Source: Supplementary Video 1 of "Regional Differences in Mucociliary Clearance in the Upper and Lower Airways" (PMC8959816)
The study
The authors film fluorescent beads on the airway surface of freshly euthanised mice to examine mucociliary clearance (MCC, the carrying of mucus and particles by beating cilia) in the nasal cavity and in the trachea.

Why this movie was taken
It is the basic recording from the intact posterior nasopharynx (PNP, the nasal region dorsal to the soft palate). Dry 3 µm fluorescent beads were placed in the anterior nasal cavity through a fine cannula about 2 min after euthanasia. The unopened PNP was then viewed from outside under a dissecting scope, through the basolateral side of the epithelium, with preparations usually held at 37 °C. The mice are normal (C57BL/6N, 8-10 weeks, according to the general methods). Single greyscale panel; bright spots include the beads, but other bright or pale features are not identified by the paper. A label, 'PNP MCC of Beads', is printed in some frames. Scale bar 500 µm. Frame interval and total real time are not stated, no clock is printed, and about half of the frames are duplicates.

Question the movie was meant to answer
What do beads of different apparent sizes do over time in the intact PNP, and does their behaviour differ with size or position?

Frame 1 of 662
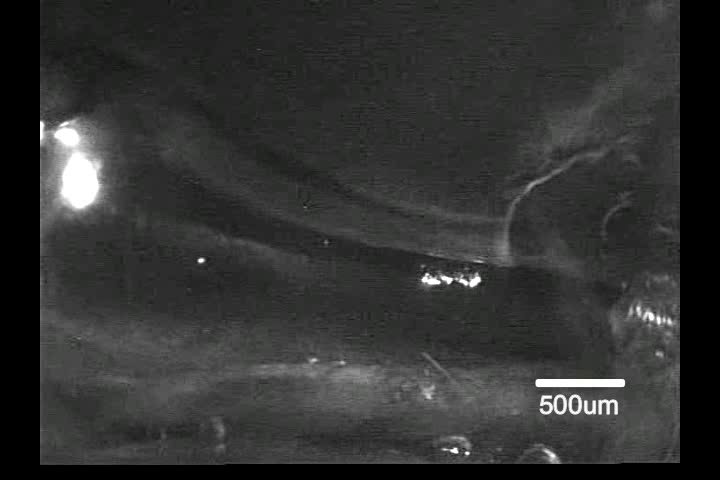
The posterior nasopharynx is a mucosal duct above the soft palate that carries air and mucus from the nose toward the throat. In airway epithelia generally, ciliated cells beat in coordinated waves within a thin watery layer, and their tips propel the overlying mucus, supplied by goblet cells and glands, along with whatever it has trapped. Cilia keep beating for some time after death because they run on the cells' own ATP; in the mouse trachea, bead transport just after euthanasia matched that in the live animal [PMC6170422]. With breathing and swallowing stopped, sustained directional bead travel would therefore mainly report ciliary transport. The duct is unopened, so its surface liquid should be largely undisturbed, and the beads are seen through the tissue wall.

The dark, elongated region between paler tissue bands is probably the duct. Material is already present: a compact spot lies alone within it, a ragged bright cluster sits farther along, and a very bright mass at one end may be a large bead deposit, though one frame cannot tell which end faces the nose. The lone spot spans roughly 40 µm, far more than one 3 µm bead, so it is probably a clump, or a bead enlarged by glare and scatter. The cluster could be beads or a fixed reflection. One frame cannot show whether anything is moving; displacement relative to the tissue will test that, and whether larger clumps travel differently from small ones.

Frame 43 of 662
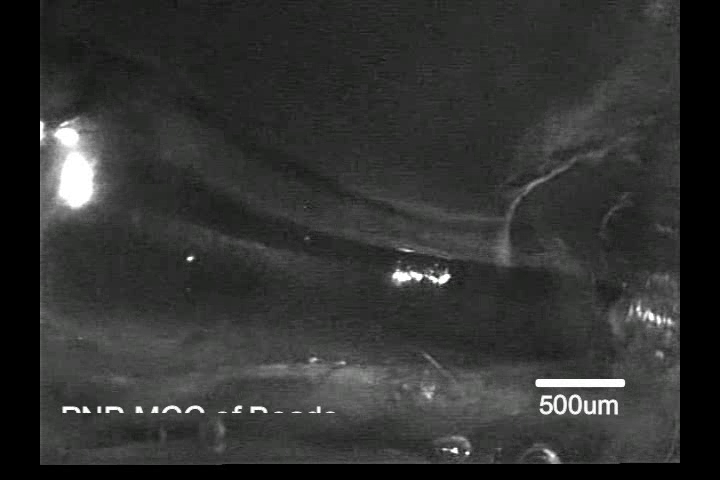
The mucosa is actively carrying material along the duct, probably by ciliary beating. The ragged cluster glides about 160 µm toward the bright mass while the vessel-like line and tissue bands stay put, so it is mobile cargo and not a fixed reflection. Its progress is steady and its outline largely holds, suggesting beads bound together, probably by mucus, and propelled by many cilia at once.

The lone spot travels the same way but only about 60 µm, while a fainter, smaller speck between them covers about 105 µm. Size alone therefore does not rank the speeds. Displacement also falls along the path: the bright mass, farthest along, moves only about 20 µm in the same direction. Local ciliary drive or mucus load may therefore matter as much as clump size.

The bright mass lies downstream of the other cargo and is itself mobile. Since nasal clearance normally runs toward the throat, that end is probably posterior, and the mass is probably a large bead clump that has already travelled most of the visible duct.

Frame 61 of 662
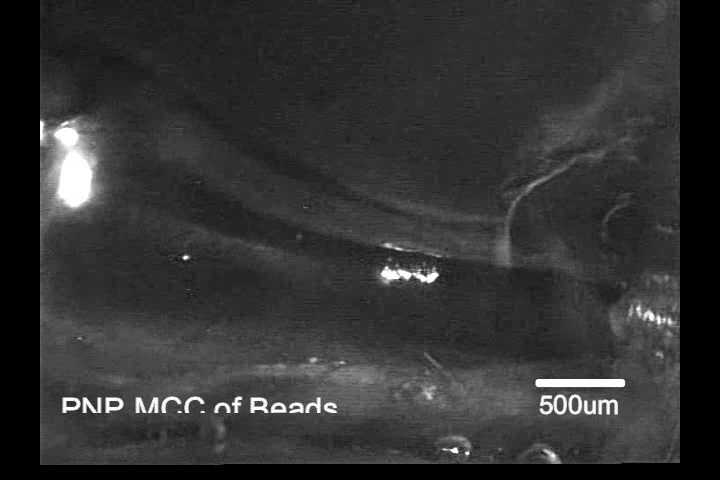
The cilia keep up a steady, one-way drive, with no sign of rundown after death. The ragged cluster advances about another 65 µm toward the bright mass, the faint speck about 45 µm and the lone spot about 30 µm, while the specks on the tissue below stay put. Per frame, each moves at about its earlier rate. Smooth travel without backsliding fits a load averaged over many cilia beating in coordinated waves, and argues against residual tissue movement.

The order is unchanged: the largest clump is fastest, but the smallest, faintest speck still outruns the brighter lone spot, so location remains as good an explanation as size. The cluster is closing on both, so material is converging along the duct. If local drive sets the speed, the cluster should slow as it reaches the tissue they have crossed.

The bright streak at the duct margin moves along with the cluster, so it is probably attached beads or the cluster's light reflected from the wall, not a fixed tissue structure.

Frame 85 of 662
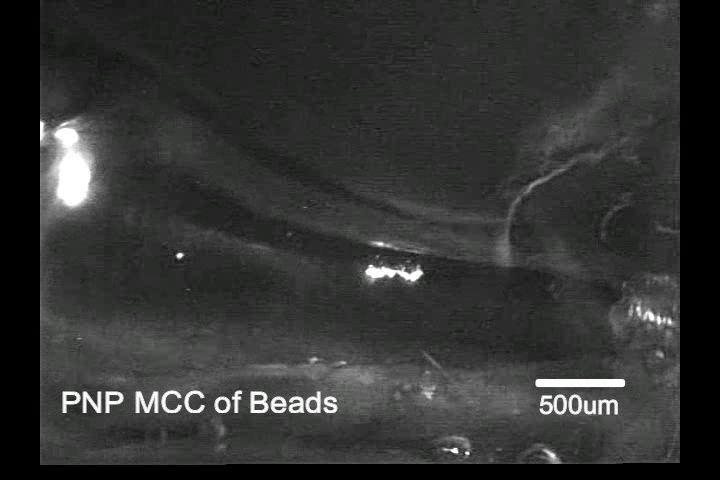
The cilia are still driving the load at a steady rate. The ragged cluster moves about 85 µm further toward the bright mass, the faint speck about 50 µm and the lone spot about 30 µm, close to their earlier rates per frame, while the neighbouring tissue stays put.

The cluster, roughly 320 µm long, keeps its length and jagged outline. Its front and rear therefore advance together, as expected of a mucus-bound raft that averages the push of many ciliated cells beneath it, although even drive along its length would look the same. Tiny specks beside it keep pace. If they are free beads, small particles can travel this fast here and location matters more than size; if mucus strands tether them to the cluster, they say nothing about size.

The cluster has narrowed its gap to the faint speck by about 30 µm, but has not reached tissue the speck was seen crossing, so the slowing predicted earlier remains untested.

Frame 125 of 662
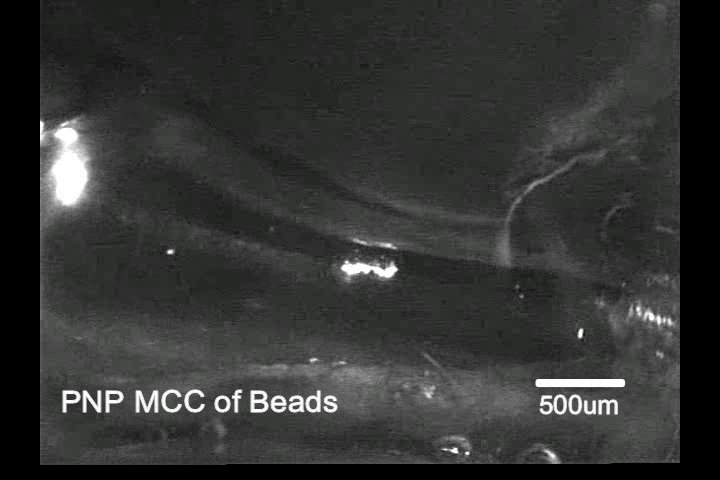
The mucosa is now receiving a second wave of cargo: a compact bright particle and a few dim specks come into view at the upstream end of the duct and travel the same way as the rest. They were probably delivered by cilia on the nasal side, though they may only have emerged from beneath overlying tissue.

These small, separate particles move about 4-5 µm per frame, at least as fast as the large cluster, which advances about 135 µm (3.4 µm per frame). The faint speck downstream covers about 95 µm and the lone spot about 55-60 µm, close to their earlier rates. Small cargo therefore travels fast upstream and slowly downstream, which strengthens the case for position over size. Ciliary drive or mucus load probably varies along the duct, although foreshortening of a curved surface could contribute.

The cluster still holds together and closes on the speck, but has not yet reached tissue the speck was seen crossing.

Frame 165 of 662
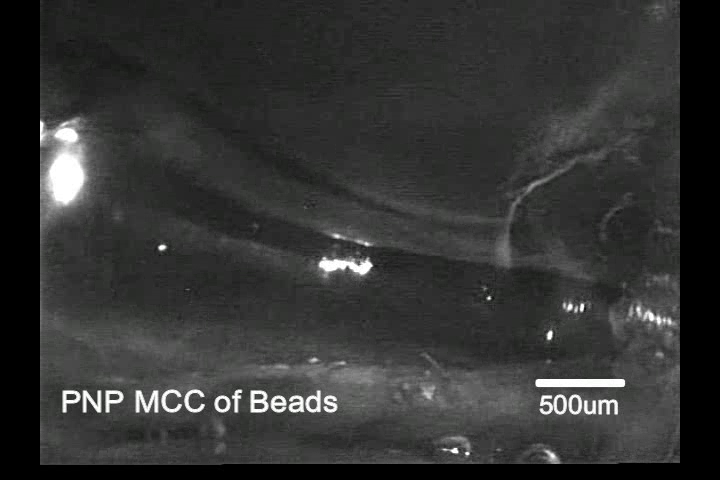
The mucosa keeps importing cargo: a short row of bright specks comes out from beneath the paler tissue at the upstream end and travels down the duct as a group. The neighbouring striped bright patch stays put, so it is probably a fixed reflection, whereas the row is probably several bead clumps held in one strand of mucus.

Ciliary drive still looks strongest upstream. The compact particle and the dim pair each cover about 175-185 µm, the ragged cluster about 130 µm, the faint speck about 90 µm, the lone spot about 45-50 µm and the bright mass only about 20 µm. The upstream particles differ in brightness yet move almost alike, which again favours position over size.

Judging from earlier displacements, the cluster's leading edge is only now level with where the speck began. The cluster has not clearly slowed, but most of it still lies upstream, and the two follow different lanes across the duct, so the test remains incomplete.

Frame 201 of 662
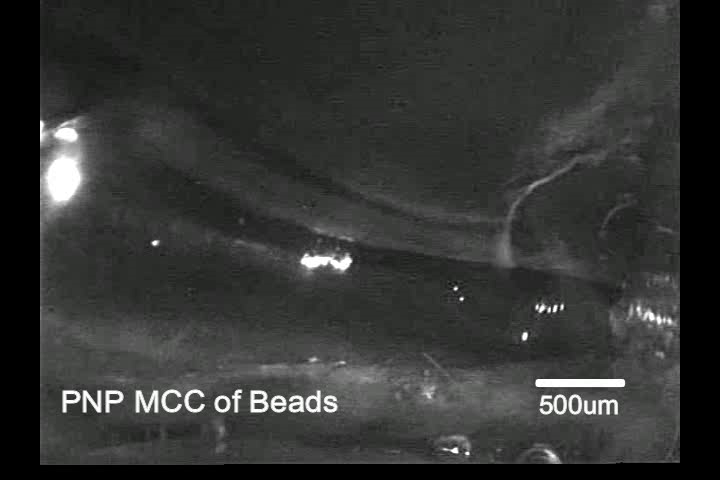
The cilia keep carrying every load one way, and the drive still looks graded along the duct. The new row and the compact particle near the upstream end advance about 140-155 µm, and the pair ahead of them about 155-160 µm. The ragged cluster covers about 115 µm, the faint speck 80 µm and the lone spot 50 µm.

The cluster now seems to be slowing as predicted. Its rate has drifted from about 3.8 µm per frame early on to 3.2. The speck has eased too, from about 2.6 to 2.3, while the lone spot has kept its 1.4, so any general ciliary rundown is small; each load may simply be reaching slower mucosa. The cluster has also shortened slightly, to about 290 µm, as if its front met weaker drive than its rear, although a duct surface curving away could produce both effects.

Judging from summed displacements, the pair is now about level with the cluster's starting place and moves about 4.3-4.5 µm per frame. Small specks and a large raft thus travel at broadly similar speeds there, again favouring position over size, though their lanes may differ.

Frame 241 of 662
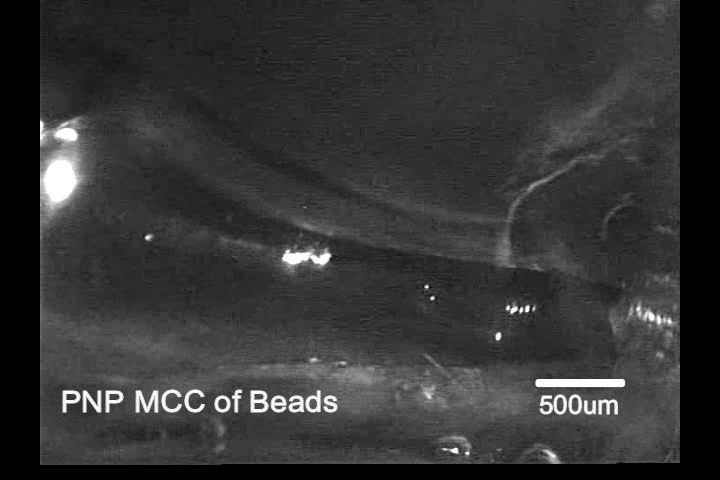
The ciliated mucosa is still carrying all the cargo one way, and the size-versus-position test is now nearly complete. The ragged cluster advances about 110-115 µm, so its rate has eased to about 2.8 µm per frame. Judging from summed displacements, most of the raft now lies past the faint speck's starting point, where the speck moved at about 2.4 µm per frame. A large raft and a tiny speck thus approach similar speeds on similar tissue, as expected if local ciliary drive or mucus load sets the pace, though their lanes differ. The speck itself is now hard to follow.

Upstream, the pair, having reached the cluster's starting zone, covers about 160 µm (4.0 µm per frame), close to the 3.8 the cluster made there. The row and compact particle move about 150-165 µm. Pair and row keep their spacing, so they are probably held in shared mucus, although uniform flow could do the same. The lone spot, at about 45 µm, holds its slow rate, so general rundown remains unlikely.

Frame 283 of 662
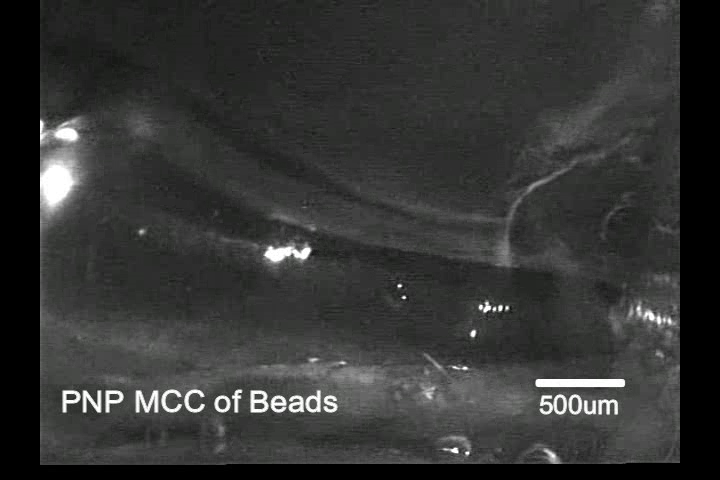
The ciliated mucosa still drives all cargo one way, and the upstream specks now slow as the raft did before them. The pair has entered tissue the ragged cluster crossed early on and moves about 155 µm, or 3.6 µm per frame. Judging from summed displacements, this closely matches the cluster's 3.5-3.8 there. Two small specks and a much larger raft moving alike at the same point along the duct is the best support yet for local ciliary drive or mucus load, not size, setting the pace. The cluster itself eases to about 2.6, while the lone spot keeps its slow 1.2.

One result complicates this. The row and compact particle have slowed to about 3.4, whereas the pair covered roughly that stretch earlier at over 4. Their lane may be weaker or carry heavier mucus, or upstream drive may be fading; the lone spot's constancy argues only against a general loss.

A streak brightens on the duct margin below them, probably light reflected from the passing beads.

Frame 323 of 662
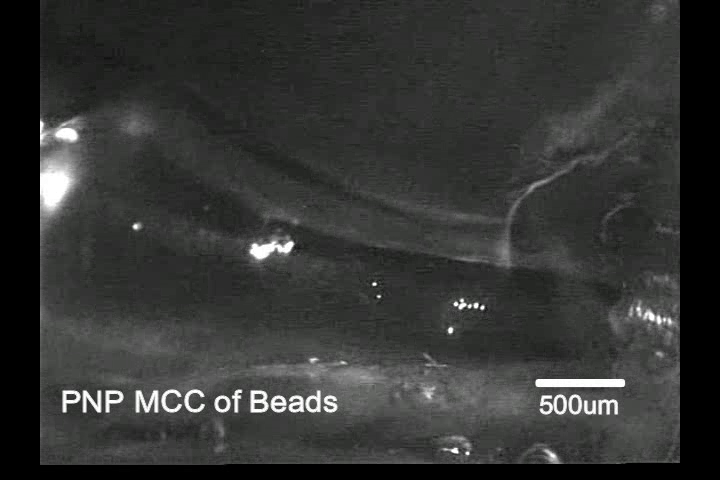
The cilia still sweep everything one way, and the raft is slowing, probably because it is entering weaker or more heavily loaded mucosa. The ragged cluster advances about 80-95 µm (2.2-2.4 µm per frame), close to the 2.4-2.6 the faint speck made early on, so a large raft now travels no faster than a tiny particle did in that region.

Its rear gains about 15-20 µm on its front, shortening it to about 250 µm, and the raft begins to tilt across its path, with its rear toward the upper margin. The mucus holding it may be compressing and shearing against a downstream brake, though a duct curving away would also foreshorten it.

Behind it, the pair holds about 3.6 µm per frame, close to the cluster's 3.2-3.4 on similar tissue. The row makes about 3.5 and the compact particle 3.3, so there is no clear further fading upstream, although both remain slower than the pair was there. The lone spot makes about 1.1. The marginal streak shifts along with the upstream particles, supporting reflection rather than fixed tissue.

Beyond the lone spot, a diffuse glow also creeps downstream along the upper tissue band, about 1.6 µm per frame. It is probably out-of-focus cargo or scattered bead light.

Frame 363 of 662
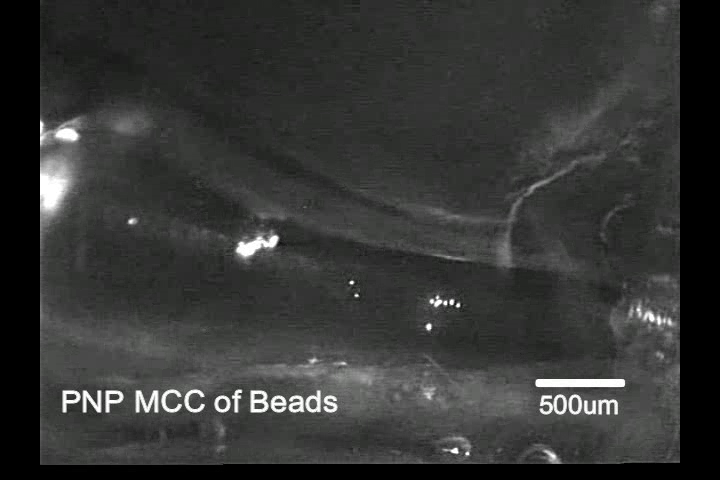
The cilia still carry every load one way, and two cargo sizes again match at the same place. The pair advances about 130 µm (3.2 µm per frame) across mucosa where summed displacements put the ragged cluster around frames 115-155, when it made almost the same speed. This supports local ciliary drive or mucus load, not clump size, setting the pace.

The cluster makes about 2.0-2.1 µm per frame and holds its length at about 250 µm, but it is turning: its long axis swings a further 8° or so, the rear rising toward the upper margin. The mucus beneath it therefore does not move uniformly across the duct. The upper lanes may be slower here, or the duct surface may be curving away. The lone spot eases to about 0.9-1.0.

The row makes about 3.4 and the compact particle about 3.2, whereas the pair exceeded 4 on that stretch. Position along the duct therefore does not explain everything: their lane may be weaker or more heavily loaded, or upstream beating may be slowly declining. The row gains on the compact particle below it, so lanes do seem to differ.

The streak on the lower margin shifts a little farther and fades, as reflected bead light would. The glow on the upper tissue band keeps creeping downstream.

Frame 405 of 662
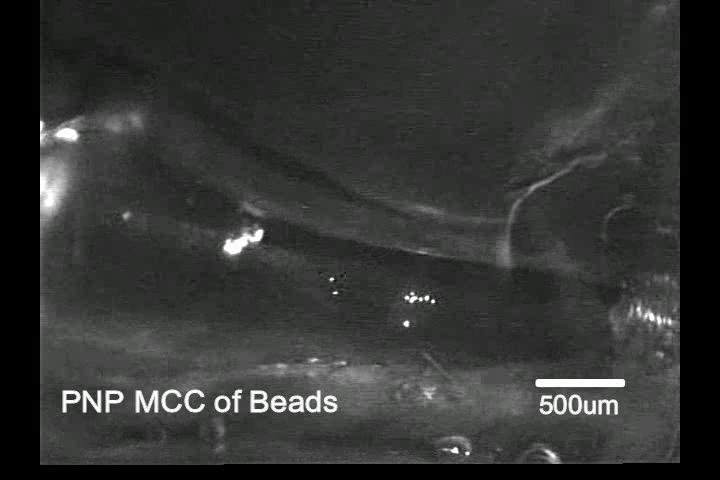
The cilia keep moving all the cargo one way, and the pair now slows on the stretch where the raft travelled before it. The pair covers about 120 µm (2.8 µm per frame, down from 3.2). Summed displacements place it where the ragged cluster made about 3.2 around frames 155-190, so the small specks are slightly slower than the large raft was. Size does not explain that in any simple way; a different lane or modest fading might. The row behind still makes about 3.3, and so gains roughly 20 µm on the pair, as expected if cargo bunches where drive weakens or mucus load rises.

The row and the compact particle (3.0) still run below the 3.8 or more that the pair and cluster reached on that stretch, so a lane difference or modest fading upstream remains possible.

The cluster eases to about 1.9 and keeps turning, its long axis now about 25° off its original line, at an unchanged length. The ends of the raft are therefore being carried unequally across the duct, or it is following a curved surface. The lone spot makes about 1.0-1.1. It is dimming, probably as it passes under thicker tissue or out of focus. The streak on the opposite duct wall advances with the row, so it is probably bead light reflected there. A second diffuse glow follows the first along the upper tissue band.

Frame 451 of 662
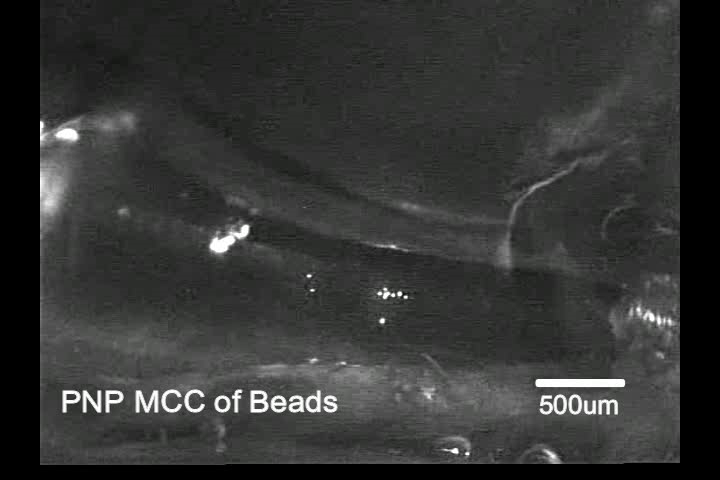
The cilia still carry all the cargo one way, and the size comparison again gives a close match. The pair advances about 130 µm (2.8 µm per frame) across mucosa where summed displacements place the ragged cluster around frames 190-235, at about 2.8-3.0. Local ciliary drive or mucus load, and not clump size, remains the best explanation.

The cluster keeps its length but eases to about 1.7 µm per frame and turns a few degrees more, to about 30°. Its front is now roughly level with where the lone spot began, at about 1.4, so the large raft is approaching the small spot's speed.

The lone spot itself moves about 30 µm (0.7 per frame, from about 1.0) while still blurring. It may be meeting weaker drive or denser mucus, or turning away from view, so its earlier constancy no longer helps exclude rundown. The pair's steady speed still argues against an abrupt general loss. The row (3.4) gains about 30 µm on the pair, as expected if cargo bunches where transport slows.

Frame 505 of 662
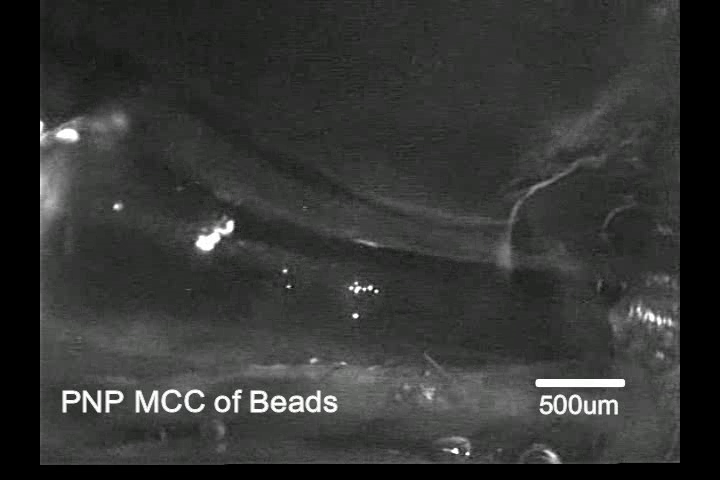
The local mucosa still appears to set the pace, and the largest cargo now nearly matches the small lone spot. The ragged cluster advances only about 80-85 µm (1.5 µm per frame); summed displacements place its middle near where the lone spot began, moving at about 1.4. The pair meanwhile makes about 2.5 µm per frame, against the cluster's 2.6-2.9 on that stretch. Agreement at two places, despite different lanes, favours weaker ciliary drive or denser mucus downstream over any effect of clump size.

Cargo keeps bunching: the row (3.1) gains about 30 µm on the pair, and the pair about 50 µm on the cluster. The row has also nearly drawn level with the compact particle (2.9), so the lane nearer the duct's middle is probably faster than the one near its lower edge. Both remain slower than the pair was there, so modest upstream fading stays open as well.

The lone spot sharpens and moves about 43 µm (0.8 per frame), still slow but not stalled.

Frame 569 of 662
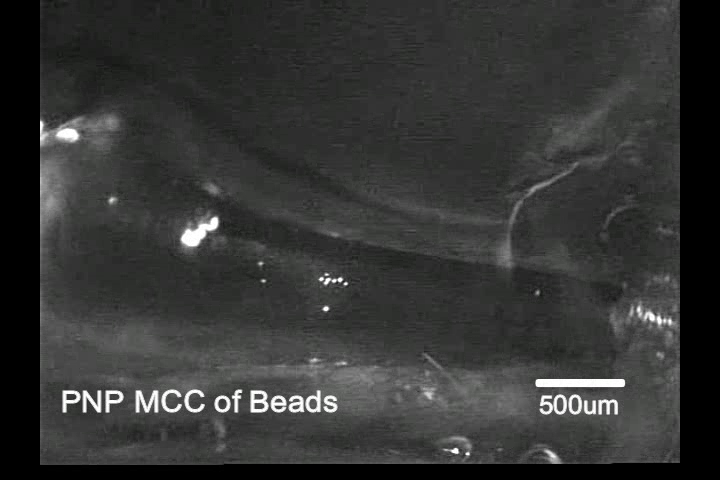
The upstream cilia appear to be still beating strongly, which weakens the idea of fading drive there. A new small speck emerges at the duct's upstream end and travels about 170 µm in its last 32 frames, roughly 5 µm per frame, at least as fast as the earlier arrivals moved when they came into view.

The position rule also holds again. The pair makes about 2.2 µm per frame where summed displacements place the ragged cluster around frames 283-350, moving at about 2.1-2.6. The cluster itself eases to about 1.3, near the lone spot's 1.2-1.4 on that stretch, while the spot holds about 0.75. The row slows to about 2.8, within the pair's 2.8-3.3 there, so any lane difference is now small.

Cargo keeps bunching: the row gains about 35 µm on the pair, and the pair about 55 µm on the cluster. Slower ciliary transport or heavier mucus downstream probably explains this, although foreshortening of a curving duct could contribute.

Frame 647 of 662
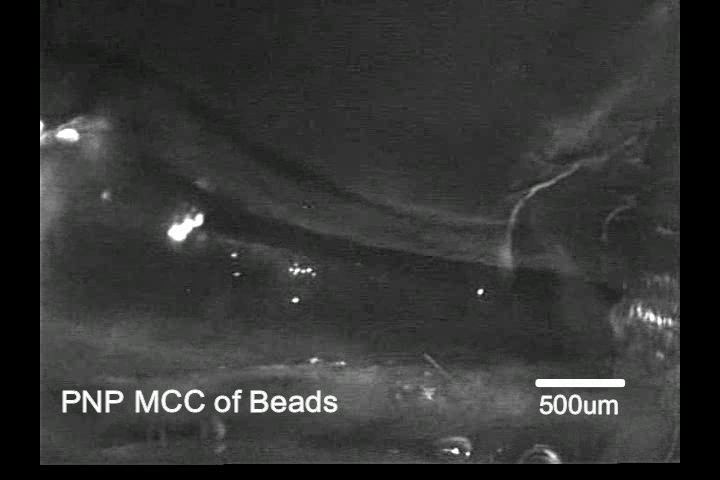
The mucosa again drives a lone small particle fast upstream, then more slowly as it moves down the duct. The new speck covers about 320 µm, easing from roughly 5 to 3.6 µm per frame. By the end that is close to what the row and compact particle made on this stretch, but about a fifth below the 4.4-4.7 the pair made in nearly the same lane. The speck entered as fast as any earlier cargo, so drive at the upstream entry has not clearly faded; farther in, modest fading since the pair passed is possible.

The pair (2.0 µm per frame) again nearly matches the ragged cluster's earlier 1.8-2.0 there, supporting local drive or mucus load over clump size. The fit is not perfect: the row (2.4) lags the 2.5-2.9 its predecessors made, and the cluster (about 1.1) is slightly below the lone spot's 1.3-1.4. Lane differences or modest rundown downstream could explain both.

Bunching continues: the pair gains about 75 µm on the cluster, while the row keeps its length and runs level with the compact particle. The lone spot creeps at about 0.6, so transport is still slowest at the downstream end.

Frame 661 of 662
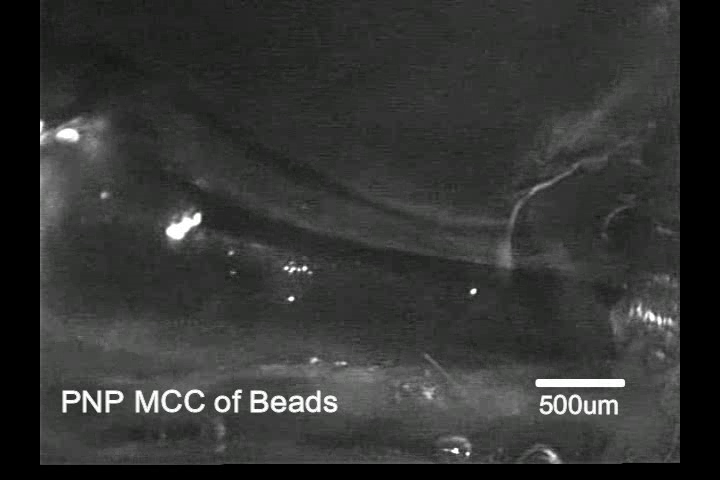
The cilia are still carrying all the cargo one way, and the grading along the duct persists to the end. The new upstream speck advances about 40 µm, the row and the compact particle about 25 µm, the pair about 20 µm and the ragged cluster about 12 µm. The lone spot moves barely 5 µm, near the limit of what can be measured. Travel is steady through nearly the whole interval, with no sign that the cilia are stopping.

The pair dims, probably as it passes under thicker tissue or out of focus, as the lone spot seemed to do earlier.

Overall, particles of different apparent size move at similar speeds in similar places and slow as they go downstream. This favours local ciliary drive or mucus load over size, though lane differences, foreshortening and modest rundown are not excluded, and the movie does not show ciliary beating or mucus directly.

